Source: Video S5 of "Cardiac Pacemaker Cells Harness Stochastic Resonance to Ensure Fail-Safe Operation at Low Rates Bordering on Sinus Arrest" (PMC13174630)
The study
The authors ask how varied signals in the sinoatrial node (SAN), the heart's primary pacemaker, relate to heartbeat generation. They image calcium in intact mouse SAN tissue, record from isolated rabbit SAN cells given sine-wave or noise currents, and run numerical models.

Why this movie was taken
It is part of the basic description of calcium activity in intact SAN tissue, at single-cell resolution. Greyscale is calcium-indicator fluorescence, brighter when calcium rises (Fluo-4 is named for the study's SAN imaging, though not in this movie's legend). No drug or genotype is stated. Two preparations are shown: SAN #3 (top) and SAN #4 (bottom). Blue outlines mark the locations of the signals of interest. High-speed camera: top at 644.192 frames per second, until frame 1100 (1.707 s); bottom at 656.581, until frame 1727 (2.630 s). The file has only 319 frames, so its playback timing is uncertain and the panels may not share a time base. Scale bars 50 µm.

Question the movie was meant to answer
How does calcium change over time inside the outlined areas, and how does this compare with the surrounding tissue?

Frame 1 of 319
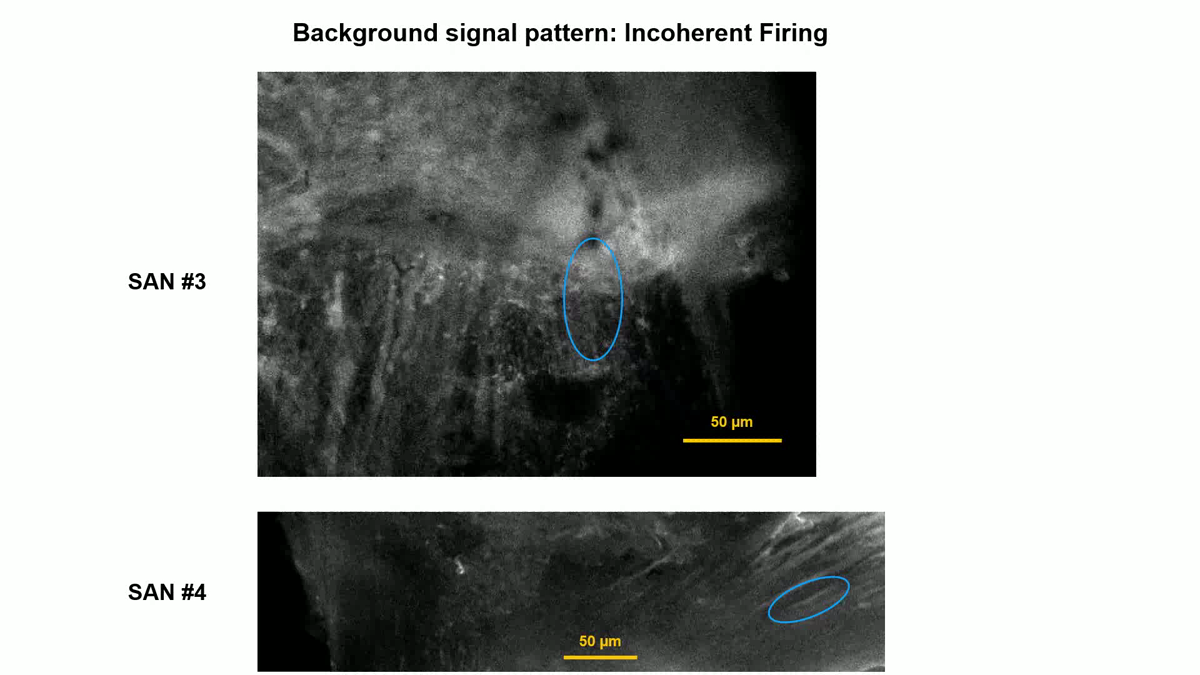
The sinoatrial node is a meshwork of small pacemaker cells, joined by sparse gap junctions and mixed with connective tissue, that sets the heartbeat. In work on isolated cells, local calcium releases from the sarcoplasmic reticulum through ryanodine receptors drive inward sodium-calcium exchange current. Together with HCN "funny" current and calcium channels, this brings the membrane to threshold. The action potential then triggers a cell-wide calcium transient, and SERCA and the exchanger clear it. Coupling normally pulls neighbours into a common rhythm, but cells can also fire out of step or only release calcium locally. The movie asks which behaviour the outlined cells show against their surroundings; its title calls the pattern "incoherent firing", which one frame cannot test.

At this moment neither preparation shows an obvious tissue-wide transient. In SAN #3, long, roughly parallel cells run below a more diffuse layer, and the outline straddles the border between them, its lower part no brighter than nearby cells. In SAN #4, the outline encloses a slender cell or bundle, slightly brighter than its neighbours, within a band of aligned fibres. Probably most cells are near resting calcium, but uneven dye loading and depth also set static brightness, so only changes over time will reveal firing.

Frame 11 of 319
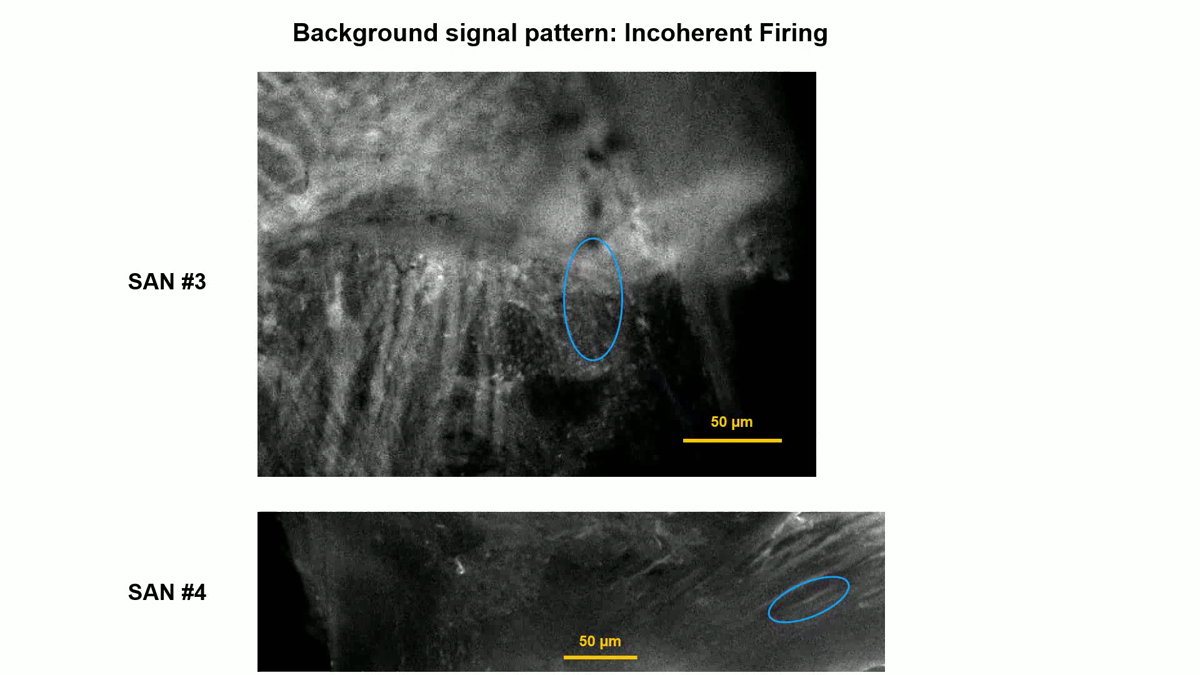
Many SAN #3 cells have begun a shared calcium transient. After a nearly flat interval, the central long parallel cells brighten first, and the curved bundles and diffuse layer follow about one frame later, all within the last three or four frames. Such a steep, widespread rise fits action potentials spreading through gap junctions: L-type channels open, and their calcium recruits ryanodine receptors along each cell. Isolated local releases would more likely appear as scattered spots.

The outlined region and the speckled patch beside it also start to rise over these frames, but only by about a tenth, against a third to a half in the strongest cells. Thin cells there may be joining the beat, or light may be scattering in from bright neighbours. Weak coupling, poor dye signal or firing later all remain possible for individual cells inside the outline, and nothing yet shows them out of step.

In SAN #4, the outlined cell and the tissue around it stay flat, so no part of that preparation has fired yet.

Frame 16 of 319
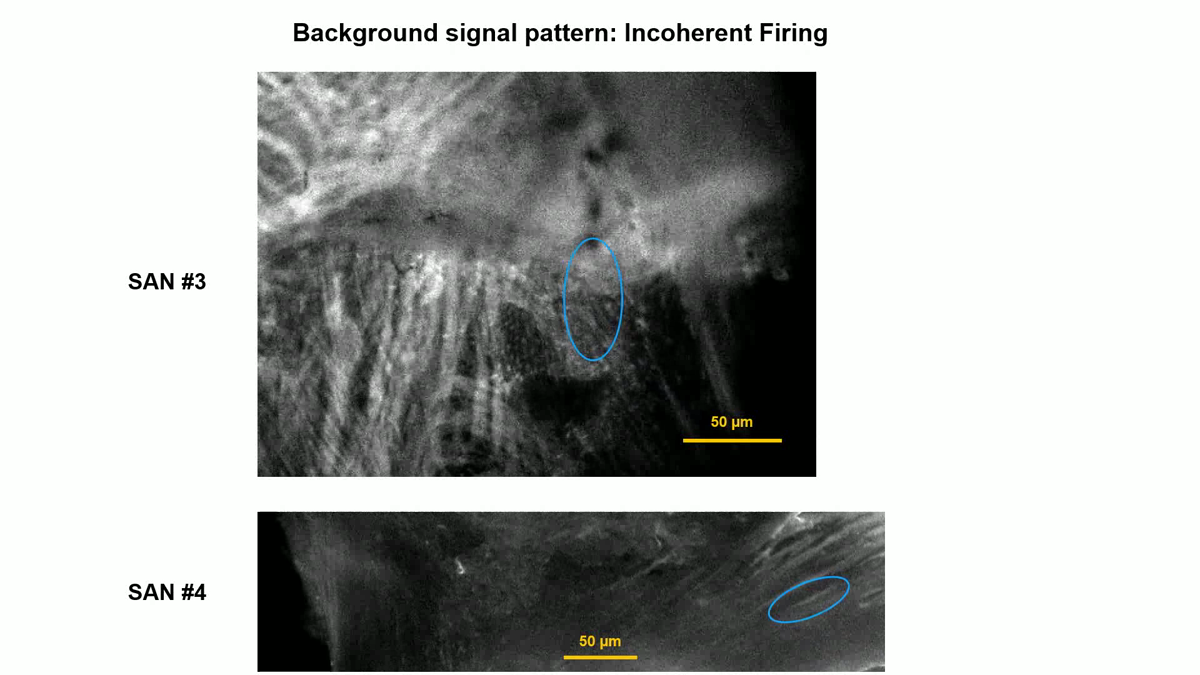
The SAN #3 cells carry their transient almost to its peak, as ryanodine-receptor release outpaces removal by SERCA and sodium-calcium exchange, although Fluo-4-type dyes also lag the calcium itself. The curved bundles and the long parallel cells climb together to more than nine tenths of their full rise, and the bundles now stand out individually. The strands curving around the speckled patch trail the central long cells by about three frames (some 20 ms if one pass of the file spans the recording), so activation seems to reach the outlined side slightly later.

Inside the outline, thin oblique stripes emerge together with those strands, and the speckled patch brightens modestly. These look like thin cells taking part weakly in the shared beat, but scattered light or a contraction-related focus shift could add to it.

In SAN #4, the tissue along the far border fires an abrupt transient of its own that begins about two frames into this interval and completes most of its rise by the end. The distant outlined cell gains only a few percent, no more than the fibres beside it, so it does not visibly fire.

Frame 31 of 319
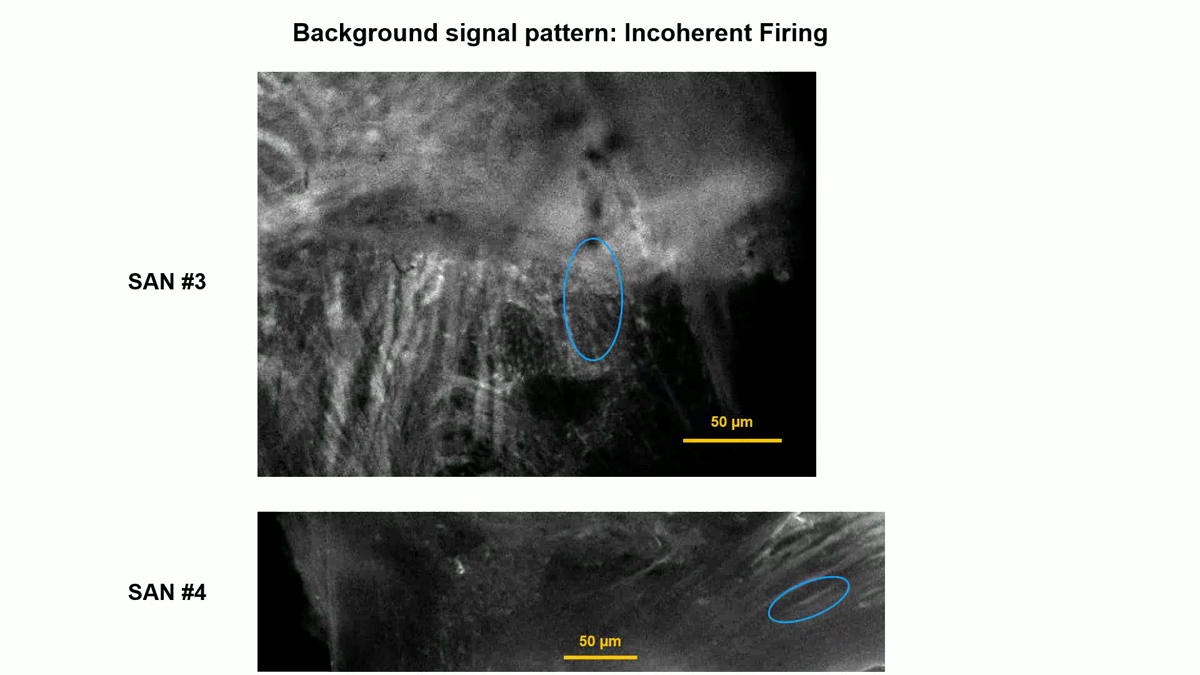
The SAN #3 cells crest a few frames into this interval and then relax: SERCA is probably returning calcium to the sarcoplasmic reticulum while the sodium-calcium exchanger expels some, now outpacing ryanodine-receptor release. The curved bundles peak about two frames before the long parallel cells and are more than halfway back to rest by the end. Half-decay takes about 11 to 13 frames, several times longer than the half-rise, as expected when pumping follows triggered release. The reversibility argues that the earlier brightening was a true transient rather than static dye loading.

The oblique stripes inside the outline and the speckled patch crest and fade over the same frames, so the weak response there is in step with the tissue. No cell in the outline fires separately.

In SAN #4, the far-border tissue peaks about five frames in, having brightened by roughly three quarters, and is then halfway back to rest by the end. This is the same quick-rise, slower-fall shape as in SAN #3. The outlined cell changes no more than its immediate surroundings.

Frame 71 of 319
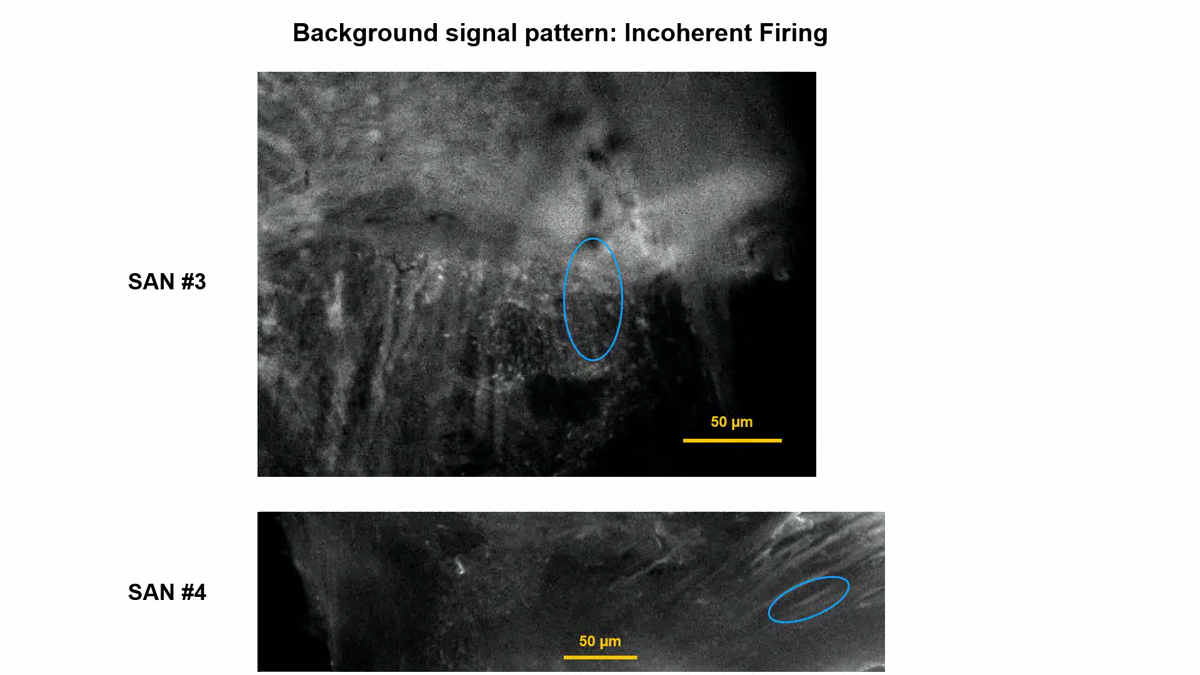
The SAN #3 cells are completing their relaxation, with clearance of calcium slowing as cytosolic levels approach rest. The long parallel cells lose most of their brightness early in this interval and then fade only slightly, while the curved bundles sink back toward the diffuse layer. This decelerating fall fits SERCA and sodium-calcium exchange working on a shrinking calcium load. The few long cells and bright spots that persist probably reflect dye loading or depth more than continuing release. No second shared transient appears.

The oblique stripes inside the outline fade out with the tissue and the region returns to its starting level. A fall that tracks the neighbours supports weak participation of thin cells, although scattered light could contribute. Independent firing remains unseen.

In SAN #4, the far-border tissue completes its own relaxation along a similar decelerating course and is at rest by the end. The outlined cell stays at its resting level, so out-of-step firing is undemonstrated there too.

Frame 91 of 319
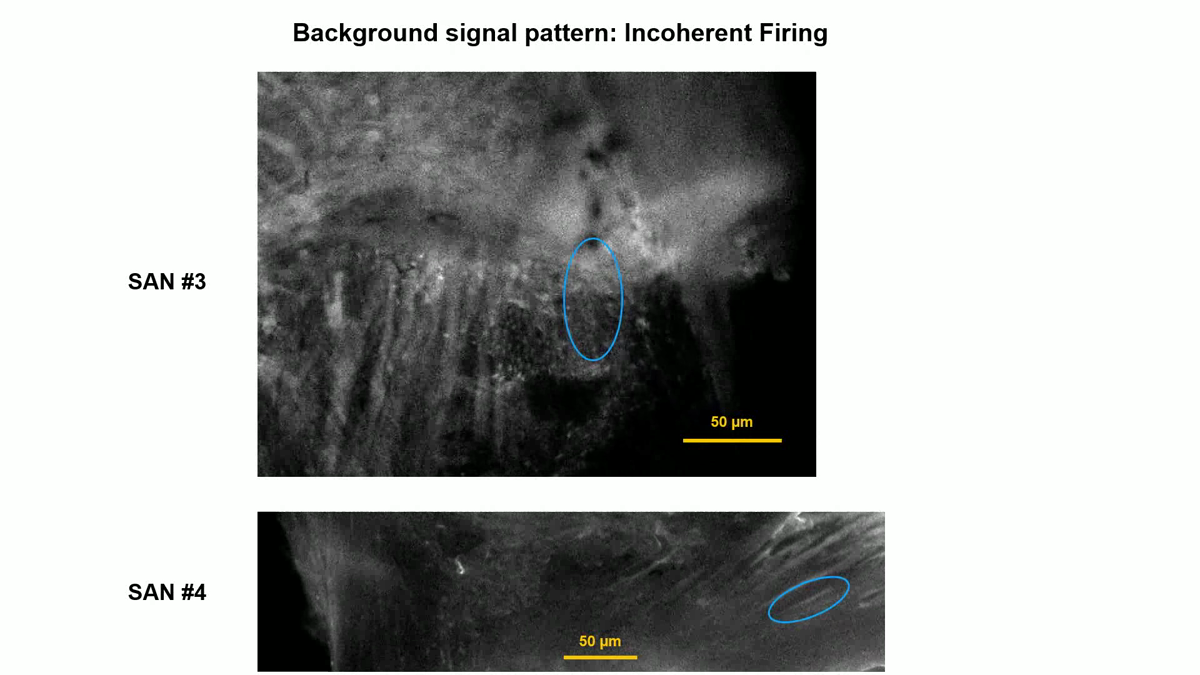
The SAN #3 cells have begun a second shared calcium transient after staying near rest for most of this interval. The central long parallel cells brighten in the last two frames and the curved bundles are just starting to follow, about 81 movie frames after the first onset (roughly 580 ms if one pass of the file spans the recording). This return supports rhythmic action potentials triggering ryanodine-receptor release in coupled cells, although two onsets cannot establish how regular the rhythm is.

The outlined SAN #3 cells are still near rest, and none fired between the two tissue onsets. Any response to this beat is yet to come.

In SAN #4, the far-border tissue fires its second abrupt transient, beginning about nine frames before the end, rising by some 70% within about five frames and cresting just before the end. It comes about 69 frames after the first, so this preparation also has a beating network with the upstroke expected of action potentials. The distant outlined cell brightens by only about 5%, like the fibres beside it, so it does not visibly fire with the border tissue.

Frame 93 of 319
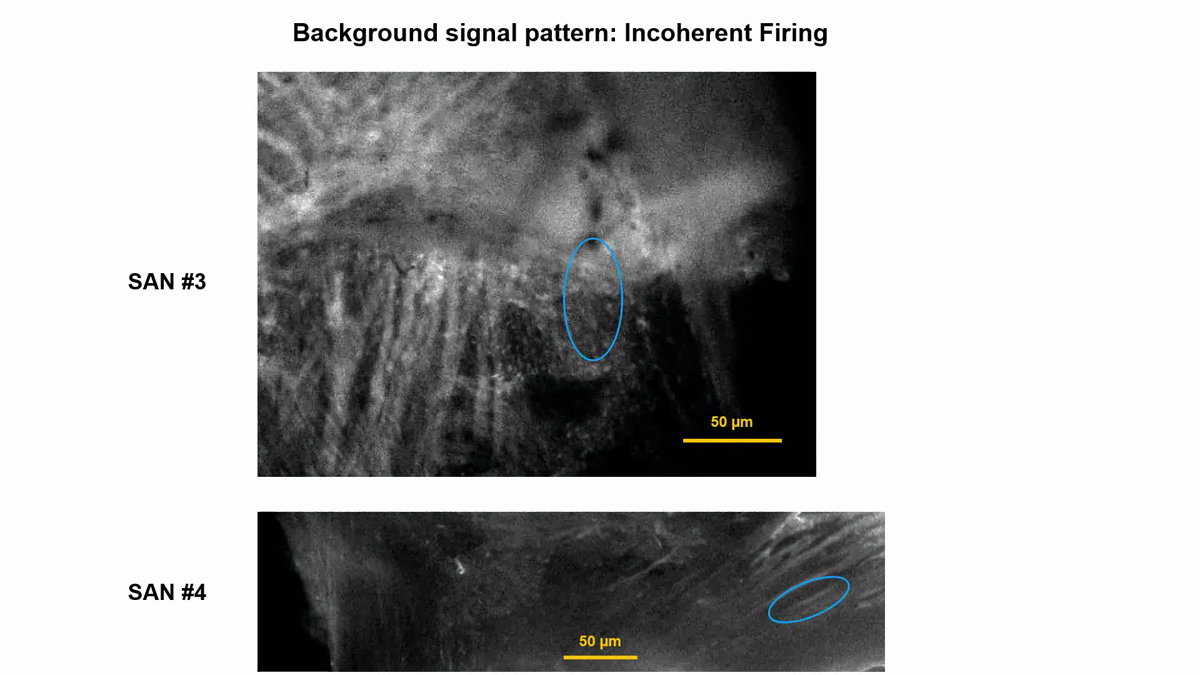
The SAN #3 cells are on the steep upstroke of their second calcium transient, with triggered ryanodine-receptor release now greatly outpacing removal. The long parallel cells brighten along their length and separate from the dark gaps between them, and the curved bundles rise just as clearly, in equal steps over the two frames. Two frames are probably about 14 ms if one pass of the file spans the recording, which fits near-simultaneous action potentials better than a slow calcium wave creeping from cell to cell. The strongest responders resemble those of the first transient, suggesting a repeatable regional pattern.

The outlined region, the speckled patch beside it and the diffuse layer above also start upward, by about a tenth, while the strands around the patch are only beginning. The outlined side therefore seems to join the beat weakly and slightly late, as before.

In SAN #4, the far-border tissue is just past the crest of its second transient and starts to dim, as clearance overtakes release. The outlined cell shows no firing.

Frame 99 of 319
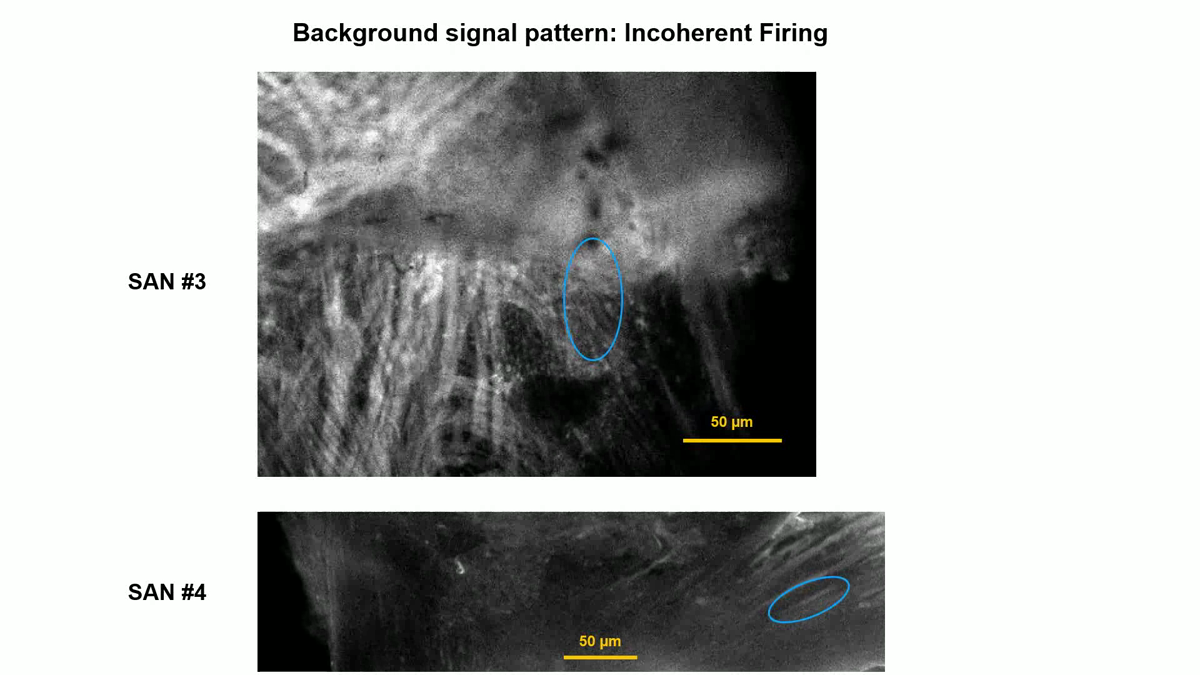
The SAN #3 cells carry their second calcium transient almost to its peak, as triggered ryanodine-receptor release still outpaces removal by SERCA and sodium-calcium exchange. The curved bundles reach their maximum by the end, while the long parallel cells are still a frame or two short of theirs. The slowing suggests release and clearance are approaching balance, although dye kinetics also shape it.

Inside the outline, thin oblique stripes emerge from the darker gaps, and the strands curving around the speckled patch brighten by about a third, trailing the central long cells by roughly three frames. The stripes appear in the same places as in the first beat, so thin cells crossing the outlined region probably join each shared beat weakly, although contraction could sharpen them too. The speckled patch also brightens modestly, perhaps partly with light scattered from its neighbours. No cell in the outline is out of step so far.

In SAN #4, the far-border tissue continues its decay and has lost about two fifths of its transient, with SERCA and sodium-calcium exchange now dominating. The outlined cell stays near rest.

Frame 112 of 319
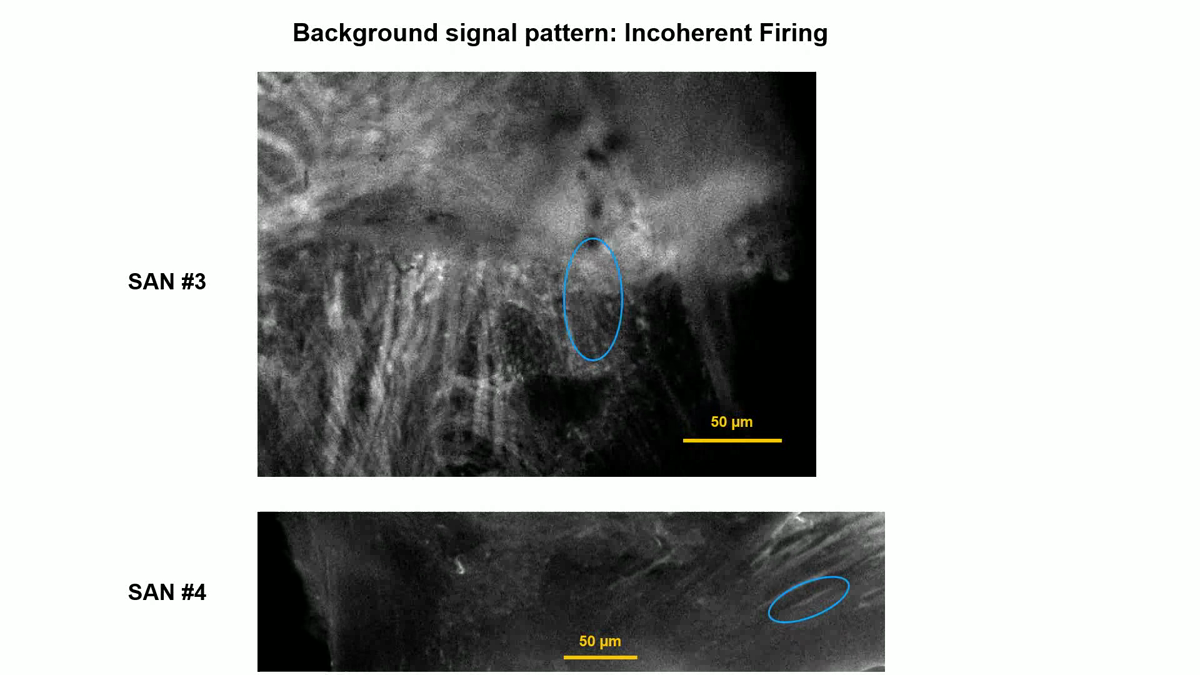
The SAN #3 cells pass the peak of their second calcium transient and relax, with SERCA and sodium-calcium exchange now probably outpacing the waning ryanodine-receptor release. The curved bundles crest in the first frame or two and the long parallel cells about two frames later. By the end the bundles have lost more than half of their rise and the long cells about two fifths. Over about 13 movie frames (perhaps 90 ms if one pass of the file spans the recording), this is again slower than the upstroke, so both transients share the abrupt-rise, gradual-fall shape expected of action-potential-triggered release.

The oblique stripes in the outline fade with the tissue, as do the strands beside the speckled patch, which supports weak, in-phase participation by thin cells there. One slender streak between the stripes behaves differently: it stops fading in the last few frames while everything beside it dims, perhaps the start of calcium release in that cell.

In SAN #4, the far-border tissue is about four fifths of the way back to rest, and the outlined cell shows no new transient.

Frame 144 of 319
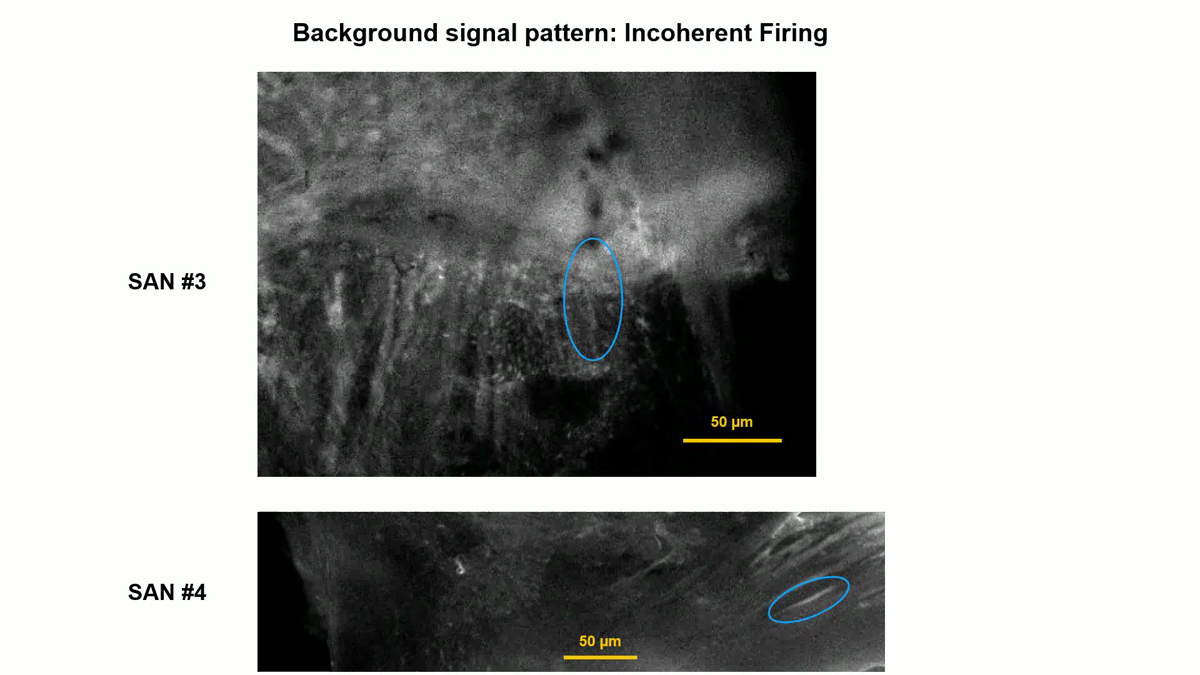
A slender cell inside the SAN #3 outline now raises its calcium out of step with its surroundings. It begins about 22 movie frames after the second tissue onset (roughly 160 ms if one pass of the file spans the recording), peaks about a third of the way through this interval, then fades, while the long parallel cells and curved bundles keep relaxing. Scattered light from dimming neighbours could not produce that. About 30 µm of the cell reaches half-maximum within some two frames. A calcium wave in a cardiac cell typically travels near 100 µm/s [PMC5932313] and would need about 20 times longer, so a late action potential with triggered ryanodine-receptor release is more likely. The transient also lasts about as long as those of the neighbours. This cell occupies different ground from the oblique stripes that rise with the tissue, so the outline holds cells of both kinds. Slow conduction through sparse gap junctions or the cell's own pacemaking could explain the delay.

In SAN #4, the outlined cell fires by itself while the far-border tissue finishes relaxing and rests. Its signal starts up around frame 115, reaches half of its rise about five frames later and then levels off, still high at the end. Adjacent fibres change little. Its onset falls roughly midway between border beats, so this cell is also out of step.

